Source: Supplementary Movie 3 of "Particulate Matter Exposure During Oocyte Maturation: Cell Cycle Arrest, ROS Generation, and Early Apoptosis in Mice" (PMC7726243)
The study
The authors culture oocytes from 6–8-week-old CD-1 mice with or without PM10, an airborne particulate pollutant, and test whether it affects meiotic maturation in vitro.

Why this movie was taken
It is the untreated control for a comparison with a PM10-treated oocyte. A germinal vesicle-stage oocyte was injected with mRNA for tubulin-GFP (green, microtubules/spindle) and H2B-mCherry (red, chromatin), held 3 h in milrinone for expression, then washed out and filmed live at 37°C. Left panel: green and red fluorescence. Right panel: the same fluorescence merged with transmitted light (DIC, gray). One frame every 5 min; the printed clock gives hours after meiotic resumption, 0.0 to 8.2 h (the legend states 0–390 min, so the stated length does not match the file). Scale bar 20 µm. Identification rests on file order and the green pattern; the frames carry no treatment label.

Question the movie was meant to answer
How do microtubules and chromatin change in shape, position and arrangement after meiotic resumption in an untreated oocyte, and when?

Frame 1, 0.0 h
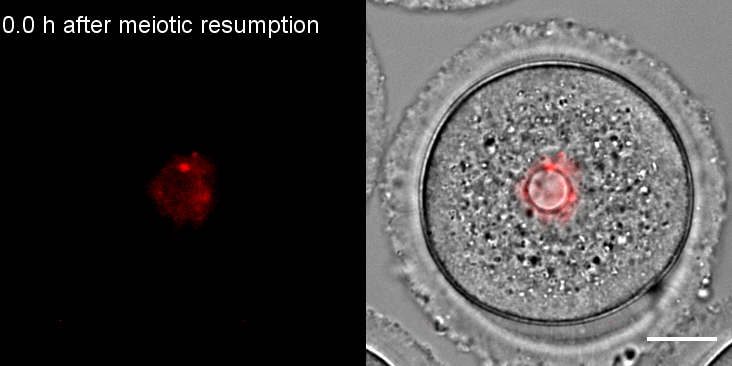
This is a fully grown mouse oocyte inside its zona pellucida, about 75 µm across, with its nucleus (the germinal vesicle) near the centre. Such oocytes wait in prophase I because cAMP keeps CDK1 inactive. Milrinone, a PDE3A inhibitor, maintains that block, and washing it out lets cAMP fall and CDK1–cyclin B activate. Known consequences are nuclear envelope breakdown, chromosome condensation and assembly of a spindle from many acentriolar microtubule-organizing centres. Actin-dependent forces then carry the spindle to the cortex, where a very unequal division expels a small polar body. The movie follows these steps through tubulin-GFP and H2B-mCherry, giving the untreated timetable against which PM10 can be judged.

The oocyte is now at the very start of this programme. Its large nucleolus is still round and sharply bounded, while H2B-mCherry fills an irregular zone roughly 18–20 µm wide around it, with brighter chromatin against the nucleolar rim, so individual condensed chromosomes have not yet formed. The ragged edge of this zone is the outline of chromatin and does not report the envelope; the intact nucleolus favours a nucleus that is still closed. Tubulin-GFP shows no visible structure, so no spindle has assembled; sparse or dispersed tubulin could fall below the display threshold. No polar body is visible.

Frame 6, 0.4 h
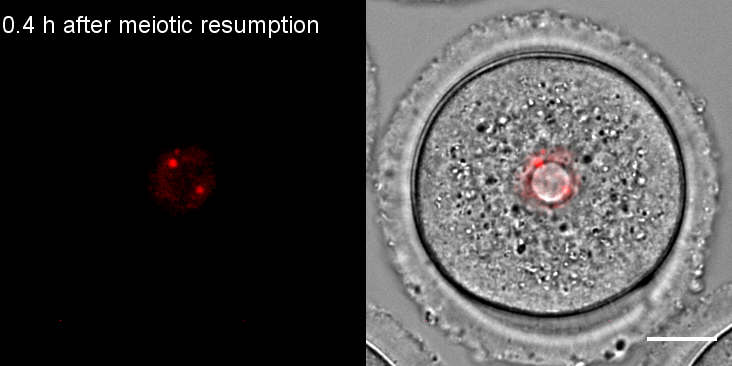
The oocyte is still in late prophase, with its chromatin gathered around the nucleolus and no sign that the nucleus has opened. The nucleolus stays round and sharply bounded throughout. In mouse oocytes it normally disperses around nuclear envelope breakdown as CDK1 activity rises, so its persistence suggests that CDK1 has not yet passed that threshold. The H2B-mCherry haze also stays confined to a zone of about the same width, as expected if an envelope still holds in unbound histone.

Two compact H2B foci persist against the nucleolar rim, one there from the start and the other distinct from 0.1 h. They are probably clustered pericentromeric heterochromatin. The surrounding haze is dimmer by 0.4 h, which could reflect early condensation or histone loss, but the nucleus shifting in focus, or bleaching, could do the same. Individual chromosomes are not resolved, and tubulin-GFP still shows no organized microtubules.

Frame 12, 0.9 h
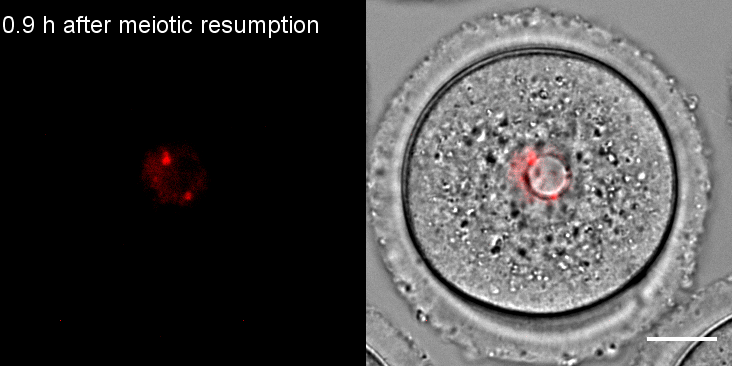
The oocyte is still in late prophase with no visible nuclear breakdown, but its nucleus is rearranging internally. The nucleolus shifts gradually from near the middle of the H2B-mCherry zone to one side, leaving most of the chromatin haze as a broad cap over the opposite side. The zone itself stays about 18 µm in its longest extent, so the envelope probably still confines its contents.

The two bright foci remain on the nucleolar rim while their positions shift slightly, consistent with heterochromatin attached to the nucleolar surface. The movement could be nucleolar drift or a small rotation of the nucleus. In growing mouse oocytes, cytoplasmic forces agitate the nucleus and move its internal bodies [PMC9424315], and the granules here do rearrange between frames, but the cause cannot be shown.

The haze goes on dimming until about 0.7–0.8 h and recovers only a little by 0.9 h, to no more than its level at 0.4 h. The oocyte's border changes focus over the same period, so a drifting focal plane may explain much of the loss, but bleaching and histone redistribution remain possible. The nucleolus stays sharply bounded, individual chromosomes are not resolved, and tubulin-GFP shows no microtubule organization, so spindle assembly is not yet evident.

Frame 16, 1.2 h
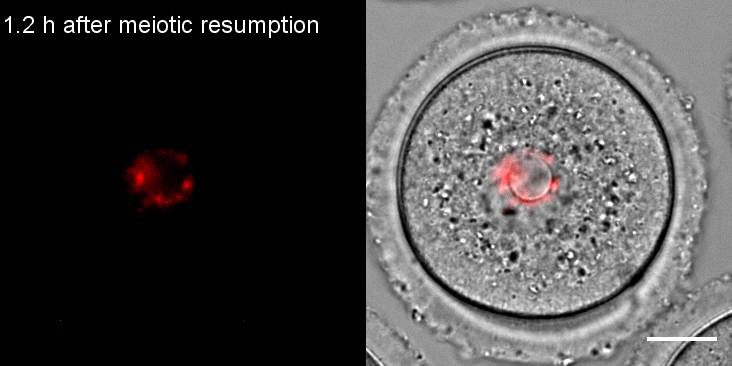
The chromatin now appears to be condensing, while the nucleolus persists. H2B-mCherry changes from a diffuse cap with two foci into brighter, coarser clumps arranged in a broken ring around the nucleolus. The clumping builds over the last three frames, which favours progressive condensation, as expected when CDK1 activity rises and condensin loads, although a focal shift could contribute. Individual bivalents are still not resolved.

The nucleolus remains round and about the same size, but its dark border thins by 1.2 h. This may be the first sign of disassembly, or only defocus. The chromatin zone stays roughly 18–19 µm wide with a more ragged edge, so envelope breakdown may be near but is not shown.

The nucleolus and surrounding chromatin also move a few micrometres together relative to the cell outline, so the nucleus as a whole is probably being displaced, perhaps by cytoplasmic forces. Tubulin-GFP still shows no organized microtubules.

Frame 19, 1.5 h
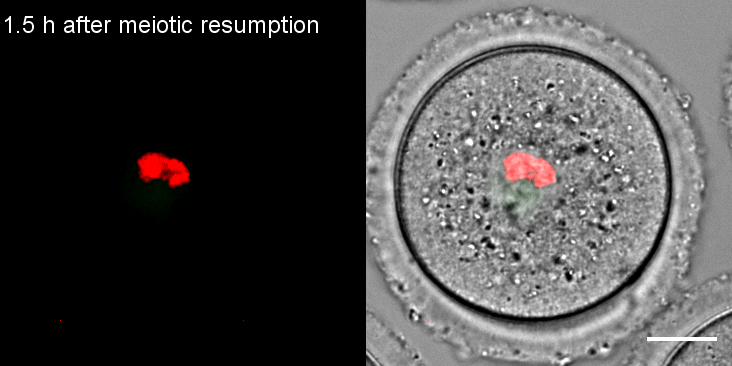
The oocyte has very probably broken down its nuclear envelope, at about 1.3–1.4 h, and entered prometaphase. The nucleolus shrinks markedly by 1.3 h and is gone by 1.4 h, so the thinning of its border at 1.2 h was probably the start of disassembly. This is the abrupt step expected once CDK1 activity passes its threshold.

As the nucleolus goes, its chromatin ring first sharpens into two thick clumps, then collapses by 1.4 h into a bright, lobed mass about 15 µm long and barely changes afterwards. Condensation and loss of the nucleolar scaffold probably both contribute, though a focal shift may add brightness. Individual bivalents remain unresolved.

Tubulin-GFP becomes detectable for the first time at 1.4 h, as a faint haze beside the chromatin, in granule-poor cytoplasm that probably includes the former nuclear space. It strengthens slightly by 1.5 h. The haze could be soluble tubulin entering that space or the first short microtubules; no fibres, asters or poles are visible, so spindle assembly is at most beginning.

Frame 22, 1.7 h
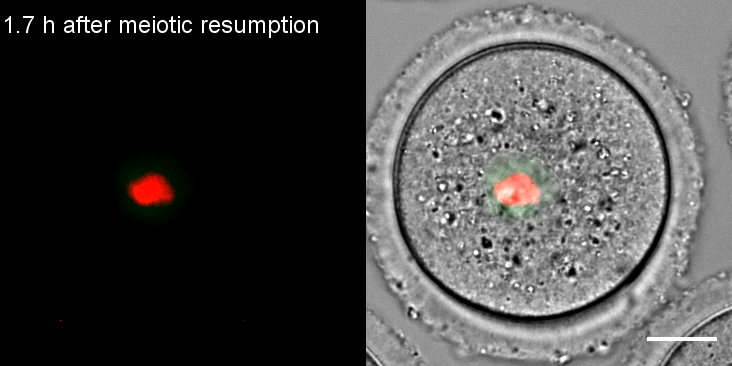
The oocyte is in early prometaphase, and its chromosomes gather into a tighter cluster inside a growing tubulin-rich zone. From 1.5 to 1.7 h the H2B-mCherry arc fills in its gaps and shortens by about 3 µm. It also moves about 7 µm while the cell outline stays nearly still. The tubulin-GFP haze lay to one side at 1.5 h, but by 1.6 h it already encircles the chromatin, which has then moved less than 2 µm. So tubulin spreads or builds up around the chromosomes first, and the chromosomes then travel to the middle of this zone by 1.7 h.

Early microtubules may be capturing and drawing in the chromosomes, with Ran-GTP around chromatin known to promote their assembly. Yet the haze is faint and smooth, about 20 µm across, close to the former nuclear zone. Soluble tubulin filling that granule-poor space remains possible, with cytoplasmic forces moving the chromosomes. The oocyte's border changes focus at 1.6 h and the chromatin edge blurs by 1.7 h, so rotation or a focal shift may contribute to the haze's spread and to the apparent compaction. No fibres, asters or poles are visible, and individual bivalents remain unresolved.

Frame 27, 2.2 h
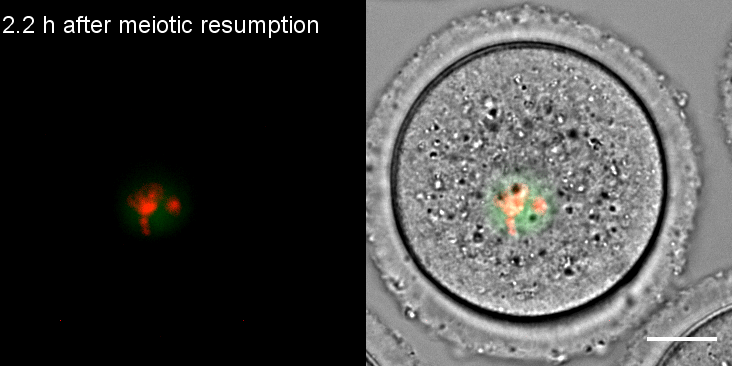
The oocyte is in prometaphase, and its clustered chromosomes are now spreading apart within a growing tubulin-rich zone. The H2B-mCherry mass is still compact at 1.8 h. It puts out a stubby lobe by 1.9 h, which lengthens into a narrow arm, while a side clump pinches away and looks separate by 2.2 h. The chromatin now spans about 15 µm in both directions, against roughly 13 by 10 µm before. The small clumps may be single bivalents or groups.

Tubulin-GFP brightens steadily, especially between the arm and the side clump, which favours microtubule assembly over soluble tubulin alone. In other mouse oocyte studies, a microtubule ball pushes chromosomes outward onto its surface, and this is probably starting here. The haze remains rounded, with no resolved fibres or poles, so bipolarity is not evident.

H2B-mCherry dims as the mass opens, probably from spreading and partly from focus. The tight cluster at 1.7 h may therefore have been partly overlapping or defocused chromosomes. The whole complex drifts about 4 µm but stays far from the cortex.

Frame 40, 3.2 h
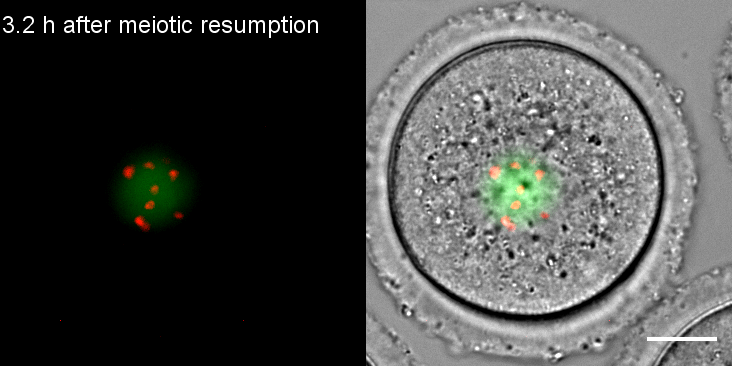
The oocyte is in prometaphase, and its chromosomes have dispersed across and around a growing microtubule ball. Most of the separation occurs between 2.2 and 2.7 h, as the H2B-mCherry mass breaks into discrete clumps that move outward. From 2.9 h the pattern of seven or eight compact foci barely changes. Several are small enough to be single bivalents; with 20 expected, the rest probably overlap or lie out of focus.

Tubulin-GFP brightens and its zone widens from about 19 to 23 µm, with most foci near its edge. In other mouse oocyte studies, microtubules first form an apolar sphere and chromosomes move along its surface [PMC12457643]. The outward spread here fits microtubules pushing chromosomes toward that surface, perhaps through arm-bound chromokinesins such as Kid, though no motor is reported. The two central foci could sit on the ball's upper or lower surface, or inside it.

The ball remains round, without resolved poles or a metaphase plate, so bipolarity is not evident. It shifts about 4 µm toward the oocyte centre, so cortical migration has not begun.

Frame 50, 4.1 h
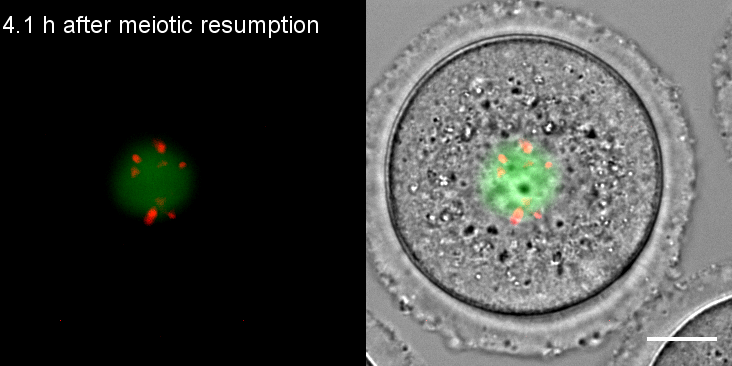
The oocyte remains in prometaphase, and its chromosomes stay scattered over a still-round microtubule ball. The two central H2B-mCherry foci dim at 3.7 h, return in the next frame, then stay faint from 3.8 h. The oocyte's border changes focus in the same frames and in the same on-off order, so this is mainly a shift of the optical section and not chromosomes leaving the centre. In the new section brighter foci line the rim and only faint traces lie inside, which fits chromosomes on the ball's surface around a largely chromosome-free core.

The foci also rearrange along the surface. One resolves into two at 3.7 h, and within the same focal section these move from touching to about 4 µm apart by 4.1 h. Two neighbours on another side merge into a thick clump, probably by overlap or clustering. In other mouse oocyte studies, chromosomes gather into an equatorial belt as poles form [PMC12457643], but no belt is evident here.

Tubulin-GFP brightens slightly, yet the ball stays round and about 24 µm wide, without visible poles. It remains near the oocyte centre, so growth has slowed before visible bipolarization or migration.

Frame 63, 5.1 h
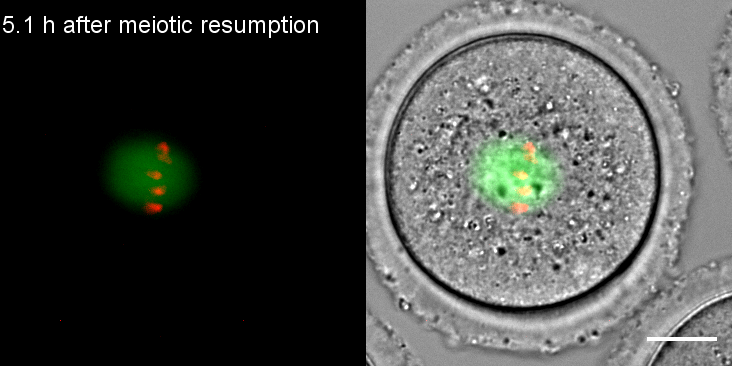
The oocyte is making its microtubule ball bipolar, and its chromosomes congress toward the future spindle equator. Most H2B foci still sit around the rim at 4.4 h, but one has been moving inward since about 4.2 h, covering roughly 6 µm by 4.9 h, and its neighbour follows from about 4.5 h. Between 4.8 and 5.0 h the foci gather into a row about 20 µm long, slightly off the ball's middle. Focus changes between these frames, but sections at similar focus before and after also show the foci narrowing into a row, so the alignment is real.

The tubulin-GFP zone begins to lengthen across the future row at 4.4–4.6 h, before the row is complete, and goes from nearly round to about 27 by 23 µm. Axis formation and chromosome alignment therefore overlap. In other mouse oocyte studies, kinesin-5 slides antiparallel microtubules apart and turns the sphere into a bipolar spindle while chromosomes congress along its surface [PMC12457643]. Several foci are elongated along the new axis, perhaps bivalents starting to be pulled toward opposite poles, but kinetochore attachments are not visible.

Gaps remain in the row, which is probably a section through a prometaphase belt or early plate. The ends are broad, without resolved poles, and the structure stays near the oocyte centre, so migration is not evident.

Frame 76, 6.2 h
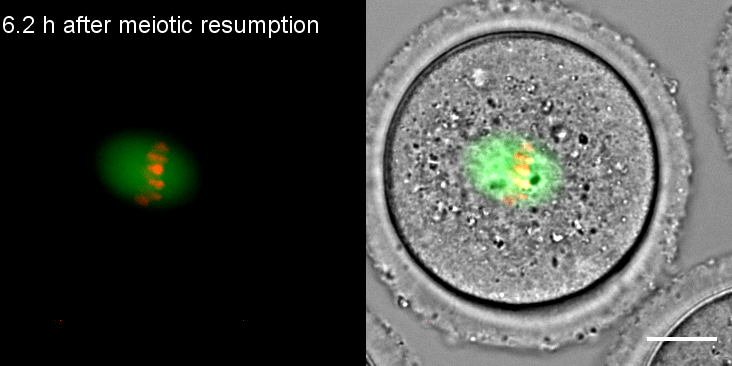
The oocyte is turning its bipolar intermediate into a recognisable spindle, with chromosomes settling into a metaphase-like plate across it. Alignment is not steady: by 5.5 h the H2B row breaks into smaller, staggered foci, then it regroups at 5.6 h and by 5.9 h forms a nearly continuous band. The scattering could be chromosomes oscillating as attachments to the two poles are made and corrected, or a different section through the belt. The fuller band then persists to 6.2 h, which favours real congression.

The tubulin-GFP zone lengthens and narrows to roughly 29 by 20 µm, and its axis tilts slightly, with the plate staying roughly perpendicular to it. This fits continued sliding of antiparallel microtubules. Several chromatin bars lie along the axis, as expected for bivalents under tension between poles, although tension is not measured.

The ends remain rounded, with no resolved poles, and a few foci still lag at the plate's margin. The spindle remains near the oocyte centre, so cortical migration has not begun, and no homologues separate.

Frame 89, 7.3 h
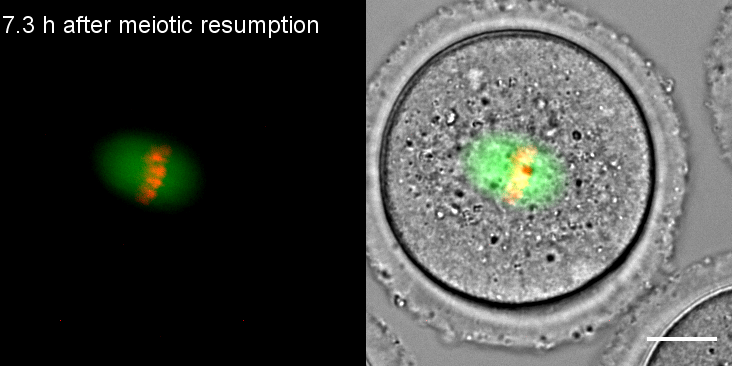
The oocyte has a spindle close to metaphase I and is still tightening its chromosome alignment. The H2B band spans about 16–18 µm across the spindle, while gaps between its foci shrink. Its margins dim at 6.5–6.8 h, and a marginal focus stands apart at 6.9–7.0 h and again at 7.2 h, then rejoins a nearly continuous plate by 7.3 h. It may be a bivalent whose attachments are still being corrected, or a shift in the optical section. In other mouse oocyte studies, stable kinetochore attachments build slowly over hours, while checkpoint signalling restrains APC/C.

Tubulin-GFP lengthens only slightly, to about 31–32 µm, so most spindle elongation is over. Its ends stay broad, consistent with acentriolar poles, though no MTOCs are resolved. The plate lies about 2 µm off the spindle's middle. A dark granule drifts over it, so the darker patch there is not a chromatin change.

The spindle remains near the oocyte centre, a little over 20 µm from the cortex at its nearer end. Migration and homologue separation have not visibly started, consistent with a pre-anaphase state.

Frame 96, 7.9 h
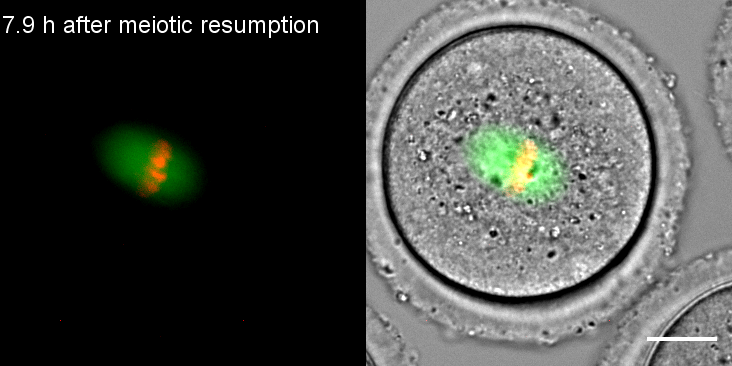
The oocyte is holding its spindle near metaphase I while its chromosomes continue to adjust within the plate. The H2B band loosens at 7.4–7.5 h, when some chromatin extends toward the larger half-spindle, and one margin remains diffuse at 7.6 h. It closes into a compact, nearly continuous band by 7.8–7.9 h. The extending chromatin returns to the plate, so this is not homologue separation. Bivalents may be shifting as kinetochore attachments are corrected, although tilt or a change of focal section could produce part of the same pattern.

The tubulin-GFP spindle stays about 32 µm long, with only a slight tilt, so its bipolar frame is now near steady state. It shifts a micrometre or two, but the whole oocyte shifts with it, so this is not cortical migration. About 6.5 h after probable envelope breakdown, the oocyte has not visibly entered anaphase. APC/C probably remains restrained, but checkpoint activity is not reported here.

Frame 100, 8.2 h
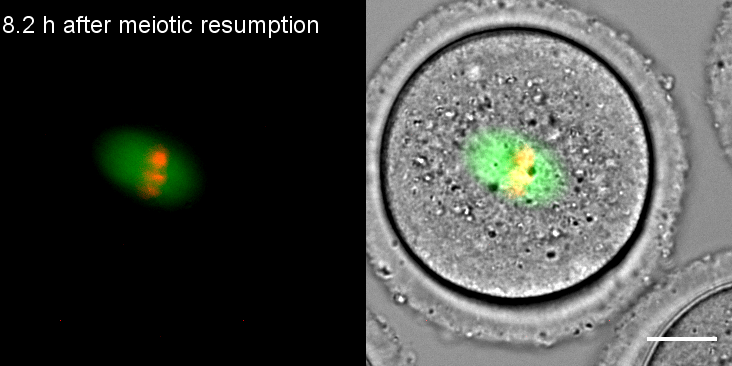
The oocyte ends the movie still holding its spindle near metaphase I, with no visible anaphase or polar body about 6.8 h after probable envelope breakdown. Its plate is still being adjusted: one margin of the H2B band turns diffuse at 8.0 h, the band becomes compact at 8.1 h, and it separates slightly into clumps again by 8.2 h. These small reversals fit bivalents shifting under kinetochore tension, but focal changes could produce them too. The band is marginally shorter, about 15–16 µm, and no chromatin masses move apart toward the poles.

The tubulin-GFP spindle keeps its length of about 32 µm, its broad ends and its central position, moving only with the whole oocyte. Microtubule turnover probably continues within this steady outline. The movie therefore gives an untreated timetable from envelope breakdown, through the microtubule ball and bipolarization, to a central metaphase-like spindle. It does not show cortical migration or homologue separation, so it cannot time them.

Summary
After milrinone washout, falling cAMP lets CDK1 drive a mouse oocyte out of prophase arrest, and its acentriolar spindle must then organize without centrosomes. This oocyte kept its nucleolus until about 1.2 h, as chromatin clumped around it. The nucleolus was gone by 1.4 h, so envelope breakdown probably fell at 1.3–1.4 h. Tubulin-GFP first became detectable beside the collapsed chromatin then, and encircled it by 1.6 h. The chromosomes clustered in this zone by 1.7 h, then dispersed between 2.2 and 2.7 h across and around a growing microtubule ball, which reached about 23–24 µm. Most lay near its rim by 3.2 h, with two still over the centre until a focus change at 3.7–3.8 h. From about 4.5 to 5.1 h the ball elongated while chromosomes gathered into a row across it. By 6.2 h a recognisable spindle carried a metaphase-like plate, and by 7.3 h elongation had nearly stopped at about 31–32 µm. Until 8.2 h the plate repeatedly loosened and closed in a central spindle. Neither anaphase nor a polar body was seen.

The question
The movie answers the question partly. It clearly shows the sequence in this oocyte: perinucleolar chromatin (0.0–1.2 h), dispersed chromosomes on a round microtubule ball (3.2 h), a bipolar spindle with an aligning plate (6.2 h), and an elongated spindle with a tighter but still fluctuating plate (8.2 h). Envelope breakdown is inferred from nucleolar loss and chromatin collapse at 1.3–1.4 h. Poles, individual microtubules and kinetochores are unresolved, and repeated focus changes limit chromosome tracking. Cortical migration, anaphase and polar body extrusion are not shown. This is one oocyte, and its clock disagrees with the legend, so intervals between events are safer than absolute times. It cannot show a PM10 effect alone.

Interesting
First, most chromosomes reach the ball's rim by about 2.7–3.2 h, some one and a half to two hours before the ball visibly elongates. Microtubule-based outward pushing may prepare them for equatorial alignment. I am fairly confident of the order but less so of the mechanism, and a single section cannot show whether the core is empty; 3D chromosome tracking with Kid or kinesin-5 inhibition would test it.

Second, the plate lies about 2–3 µm off the spindle's middle from about 5.0 h to the end, leaving one half-spindle larger. Unequal pole strength or MTOC material could cause this, but spindle tilt could mimic it. I am moderately sure of the asymmetry in this plane. Z-stacks with pericentrin and kinetochore markers would measure both halves.

Third, the spindle remains central about 6.8 h after probable breakdown, while plate order fluctuates. The movie may simply stop too early: in the study's other untreated oocyte, which carries cyclin B1-GFP, homologues separate about 8.5 h after the nucleolus is lost. So the absence of anaphase here is no sign of delay. Migration may be waiting on actin organization, and movement along the optical axis would be missed. I am confident of the in-plane position, not its cause. Longer 3D filming with an actin probe and Mad2 or securin reporters would separate these possibilities.

